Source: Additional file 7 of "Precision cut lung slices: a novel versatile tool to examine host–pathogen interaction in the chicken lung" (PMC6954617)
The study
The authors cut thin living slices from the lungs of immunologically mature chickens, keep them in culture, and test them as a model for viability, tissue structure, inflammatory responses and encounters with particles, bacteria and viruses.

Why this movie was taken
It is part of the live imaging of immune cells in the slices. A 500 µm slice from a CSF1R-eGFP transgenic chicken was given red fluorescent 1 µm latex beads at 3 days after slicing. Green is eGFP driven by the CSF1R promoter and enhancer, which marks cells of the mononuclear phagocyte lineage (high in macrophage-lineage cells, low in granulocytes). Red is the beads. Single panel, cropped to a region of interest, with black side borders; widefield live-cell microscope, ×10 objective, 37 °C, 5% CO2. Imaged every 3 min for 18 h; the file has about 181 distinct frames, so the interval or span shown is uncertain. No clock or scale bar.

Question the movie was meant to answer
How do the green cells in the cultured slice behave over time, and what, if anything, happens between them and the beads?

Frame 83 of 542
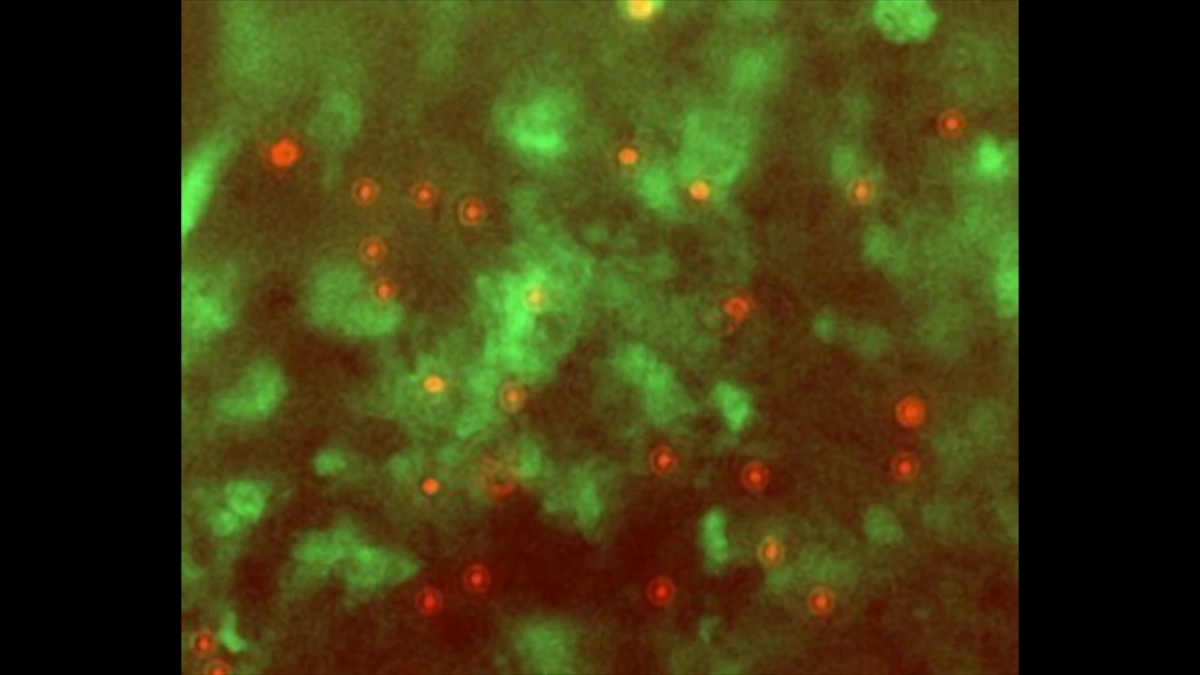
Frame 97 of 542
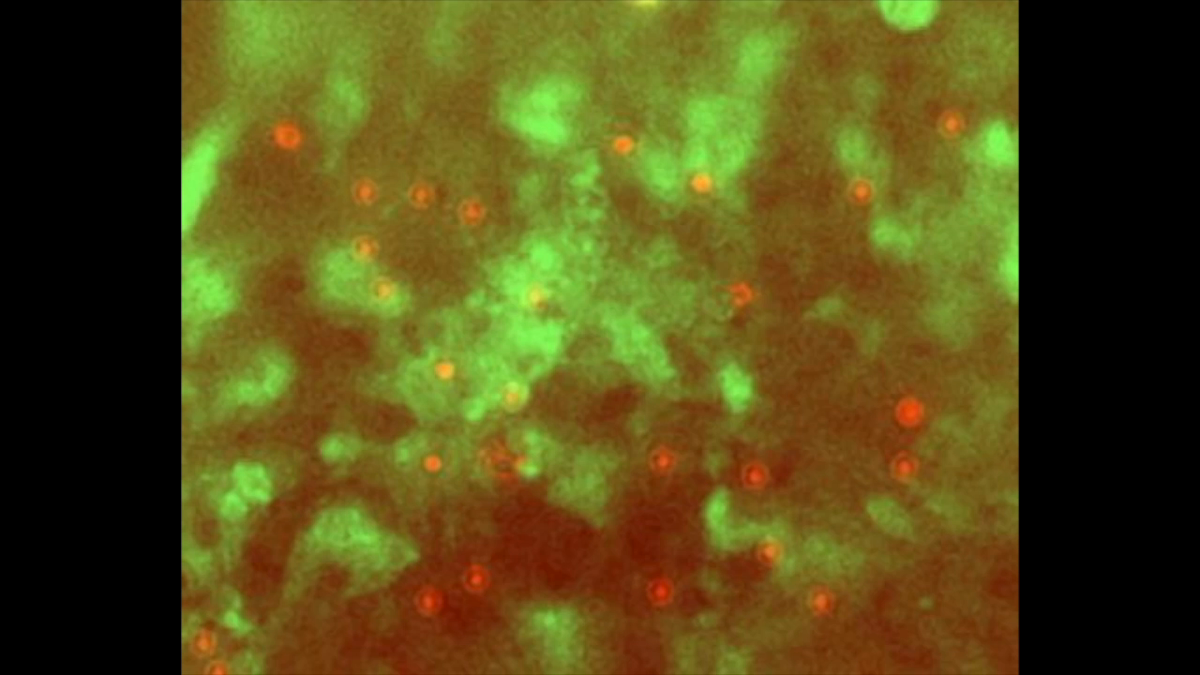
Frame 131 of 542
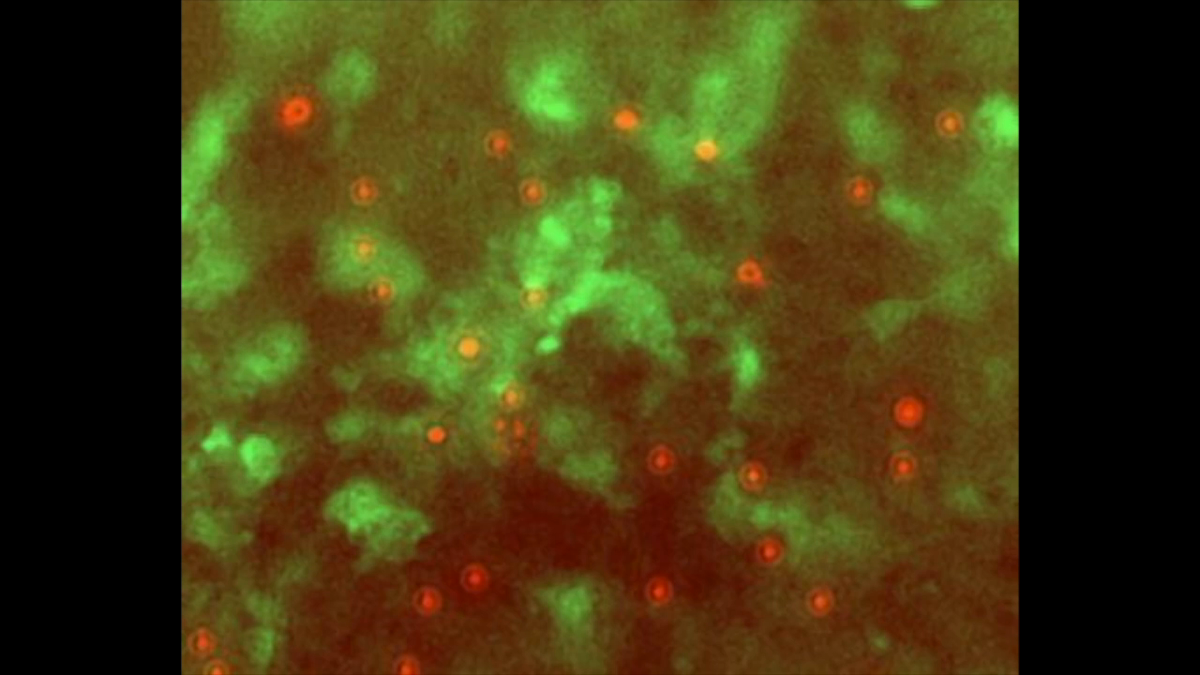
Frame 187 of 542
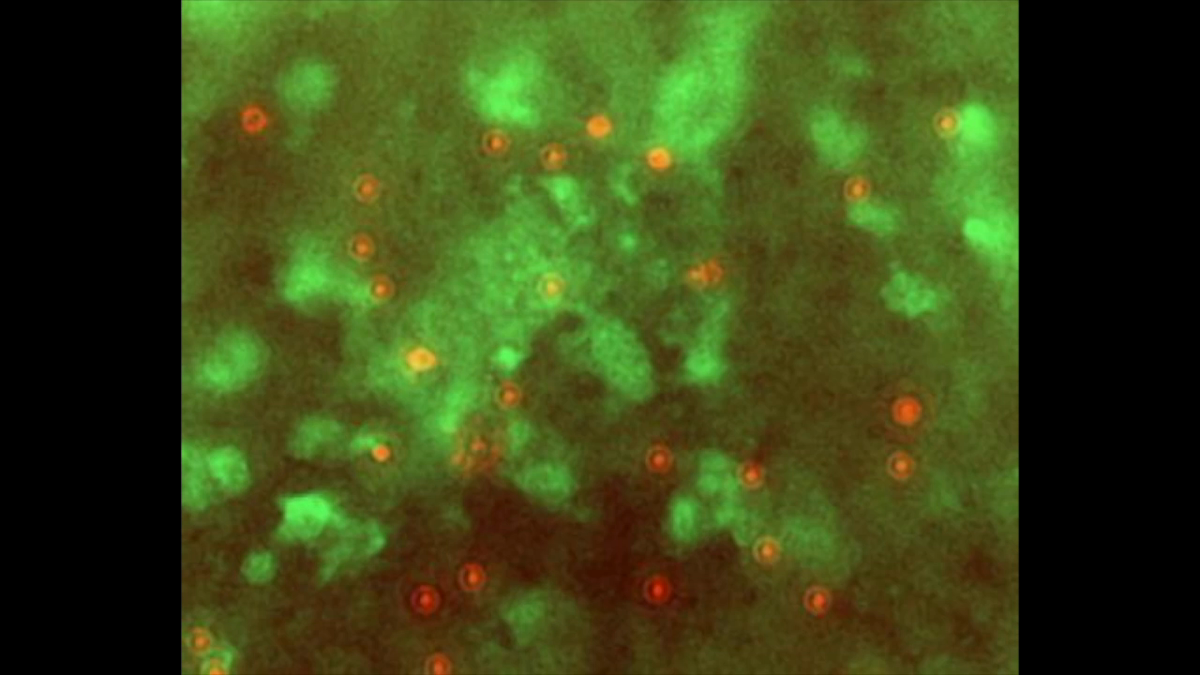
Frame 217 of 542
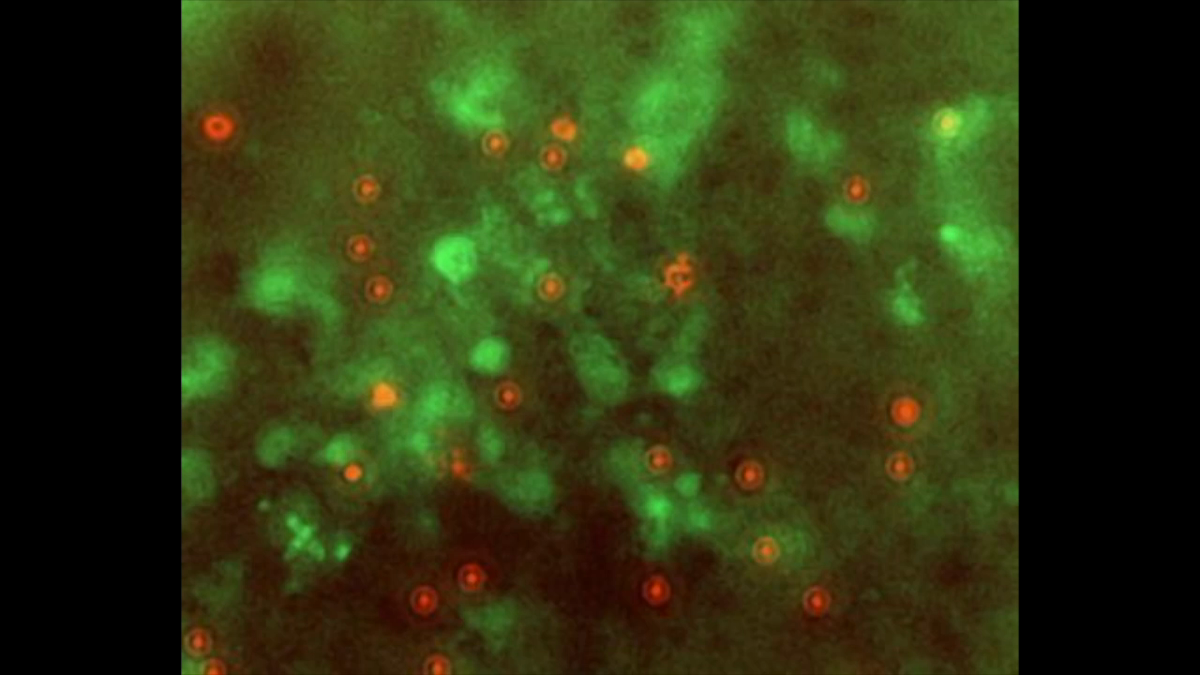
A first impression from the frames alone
A phagocyte process reaches a sharp bead and its label condenses there. Seen: a dim cell beside the bead elongates toward it (about 109-139) and its arm ends at the bead by 155-170. A small bright cap then forms against the bead (186-187). By 201 there are two labelled bodies, a dim one at the original site and a brighter one at the bead. The notes record only the final cap. Inference: this could be a directed process with cell contents moving into its tip, or one overlapping cell crawling away from another toward the bead. It is one of the few approaches that ends in a lasting contact.

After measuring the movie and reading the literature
Bead's neighbour cell predates the supposed reaching arm
A green arm seems to grow from a dim lung immune cell to a plastic bead and brighten there, but in this one event a second green body was already beside the bead before the arm appeared, and it brightened as the whole tissue slipped sideways, so no reaching or uptake is shown.

The first reader saw a dim cell left of a sharp bead stretch toward it, touch it, and gather its green label into a bright cap. If true, a lung phagocyte would be reaching out and moving its contents into the tip. This is one event around one bead, and the decisive tests (a z-stack, a nuclear label, repeats) cannot be run here.

The pictures are partly as described. The dim cell comes nearer the bead, a green bridge strengthens at about frames 129-177 (trough-to-peak ratio 0.45 to 0.76), a bright cap is present by 182-188, and two bodies are clear by 200.

The story fails when followed earlier and in the frame of the bead. A green body already sits about 30 px from the bead in 11 of 11 profiles from frames 68-128. The later cap lies where that body was; the two merge with the bridge in 134-176, so its continuity there is inferred. Nor was the bead a fixed target: between 110 and 176 it moved about 45 px upward, mostly with the tissue, and about 12 px up and 13 px left relative to it.

The cap appears at a telling moment. Between frames 176 and 182 its brightness goes from 0.64 to 0.91, and between 179 and 185 the tissue slides roughly 35 px left and 25 px down, taking the bead along, while most ringed beads stay put. The dim cell loses no brightness, as it should if its contents had moved. Two results cut against pure focus change: the dim cell does not change at the lurch, and the bead-side body keeps brightening afterwards. Some real rounding is therefore possible; its cause is untested.

Body and bead stay neighbours, but uptake is not seen. Green at the bead core stays at 0.37-0.52 in 13 of 13 frames through 278 and becomes one-sided. The same measure catches the authors' arrowed engulfment, from about 0.8 to 1.14 and then about 1.5. Nearness is unremarkable in 7 of 8 frames tested, where 15-48% of virtual beads are as close; the eighth gave 1%.

The other bead movie showed no such sequence at 15 frames viewed. The paper claims engulfment in general, not this event. Lung macrophages moving short distances toward particles are already published (PMC12594175), as is bead uptake in these birds (PMC6389226).

Verdict: overlapping bodies in a slipping slice, about 75% likely; directed reaching with tip condensation about 5%.

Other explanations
1. Directed process whose tip fills with the dim cell's contents (first reader's lead). About 5%. FOR: dim cell nears the bead, bridge contrast rises to 0.76, cap appears at the bead. AGAINST: a bead-side body exists before the bridge; no matching loss in the dim cell; timing equals the tissue lurch; the bead itself moved toward the cells. Not tested: tip direction against many virtual beads; with one event it cannot be.
2. The bead-side cell really crawls up to or rounds against the bead, the dim cell being a bystander. About 15% as the main cause, and compatible with overlap. FOR: distance falls from 32.6 to 17-20 px, brightening continues to 1.27, body and bead stay neighbours to about frame 278. AGAINST: green does not rise at the bead core; the distance returns to 26 px; the tissue carries both.
3. Chance nearness. Not excluded. In 7 of 8 frames tested, 15-48% of random virtual beads lie as close to a green body (48, 34, 28, 22, 31, 15, 29%); in 1 of 8 (frame 212) only 1% do. There the detected peak is 3 px from the bead, which disagrees with the 20+ px found by a check and may be bead light in green (inference).
4. Display scaling as the sole cause. Unlikely (under 5%): global scale is 128-143 across frames 104-194, while only one of the two bodies brightens.

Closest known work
Nearest: PMC12594175 (passages opened). Mouse lung intravital imaging; alveolar macrophage migration appeared randomly oriented, with directed movement toward nanoparticle clusters over about 10-20 µm and phagocytosis. Same: live phagocytes approaching particles in lung. Differs: species, particle, preparation, and a tracked result rather than one ambiguous event.
PMC6954617 (opened): same movie, general claim of engulfment; does not describe this event.
PMC6389226 (passages opened): same reporter birds; 1 µm fluorescent beads given into the trachea are taken up by mononuclear phagocytes and epithelium; no process dynamics in the passages read.
PMC6032007 (opening of abstract only): filopodia and target capture in phagocytosis controlled by fish receptors.
Left as new: nothing that the pixels support.

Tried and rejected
Two other sites: the arched cell over a ringed bead, and the right-hand lower cell with ringed beads. Neither matches the full sequence, and their beads are out of focus and fixed in the image. A first bead tracker lost the bead in the lurch (positions after about frame 182 invalid) and was replaced with a wider search there. The band-based peak finder sometimes picked shoulders; the two-dimensional measure was added, but it always returns a maximum. Virtual beads gave no consistent enrichment. The core-overlap measure was validated on one arrowed engulfment.

